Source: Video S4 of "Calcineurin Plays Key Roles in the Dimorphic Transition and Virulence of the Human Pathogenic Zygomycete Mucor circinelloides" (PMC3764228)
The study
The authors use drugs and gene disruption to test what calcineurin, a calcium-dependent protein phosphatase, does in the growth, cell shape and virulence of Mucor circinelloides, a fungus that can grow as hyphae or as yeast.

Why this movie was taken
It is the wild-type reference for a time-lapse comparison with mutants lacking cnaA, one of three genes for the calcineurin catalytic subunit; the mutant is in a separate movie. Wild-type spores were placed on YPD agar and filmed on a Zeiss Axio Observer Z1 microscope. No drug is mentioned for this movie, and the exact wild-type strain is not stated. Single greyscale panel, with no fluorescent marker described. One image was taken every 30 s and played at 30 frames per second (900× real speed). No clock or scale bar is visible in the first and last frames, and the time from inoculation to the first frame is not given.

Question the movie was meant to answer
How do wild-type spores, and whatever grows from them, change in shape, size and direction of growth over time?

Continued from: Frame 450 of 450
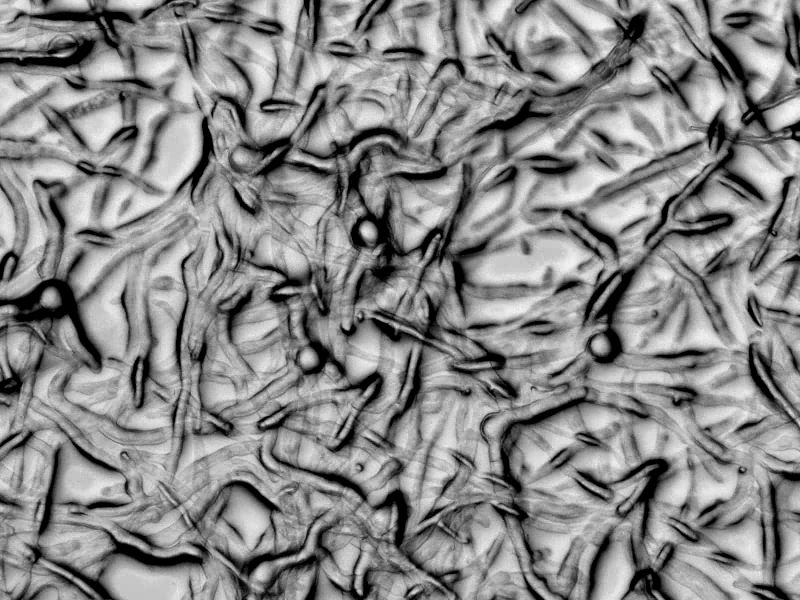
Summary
Wild-type *Mucor* spores first grow as spheres, then move growth to tips, and finally multiply those tips by branching. For a little over an hour all ten spores swell in place, by about a third in diameter each half hour, probably by turgor stretching a wall renewed all around. The first two bulge at about 70 minutes, when diameter has roughly doubled; seven have polarised by 88 minutes, when it is nearer 2.4 times the start, and the last at about 98 minutes. Most soon bear several tubes. Mother cells then hold their size, so new wall and membrane probably go mainly to the tips. By 150 minutes many first tubes have slowed or stopped while newer tips and side branches elongate, some at about half a spore diameter per minute. Branches then fill the gaps and hyphae overlie one another in a layered network. From about 200 minutes visible new growth falls, to roughly a quarter of its peak by the end, as open agar runs out. Shared cytoplasm probably feeds the active tips. Neither yeast budding nor cell fusion is demonstrated.

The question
The movie answers the descriptive question clearly for early growth and partly for later growth. Frames 1 to 117 show round spores enlarging without direction; by frame 178 most have germ tubes, often two pointing in different directions. Frames 248 and 301 show unequal, bending tubes and side branches, and frames 358 and 450 the layered network. Growth directions vary between tubes, with no common heading visible, and at least three tips bend when they meet another hypha. Late direction and speed are less certain because hyphae overlap and surface from other depths. Without a scale bar or inoculation time, absolute sizes and germination time are unknown. This movie alone does not test the role of *cnaA*; in the companion mutant movie some tube tips split into two, whereas the early branches followed here arise from the flanks of tubes, sometimes close behind the tip.

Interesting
First, several polarity sites coexist on one spore, yet sibling tubes often grow unequally, and some first tubes stall as newer ones advance. Tips may compete for vesicles. I am confident of the unequal growth but only moderately of the cause, as hidden depth could mislead. Tagging vesicles and laser-ablating one tip would test whether its sibling speeds up.

Second, an arrested tube can grow again, but not from its old tip: the left germling's long-static upper tube buds just behind a tip that never moves, by frame 358, and the central germling's downward tube had sprouted near its base while its tip stayed still to the end. Arrest may be a lasting loss of the tip's growth machinery in a cell that can still build a new site. I am confident of these two cases. Imaging calcium, actin and vesicles through arrest and rebranching would test it.

Third, each mother cell stops swelling at about the time its own tubes extend: the earliest spore to germinate levels off first, and the central laggard swells on until its tubes appear. This suggests that wall synthesis is redirected rather than added to. I am confident of the size plateau, less so of the mechanism. Pulse-labelling new wall, or disrupting actin to see whether swelling resumes, would test it.

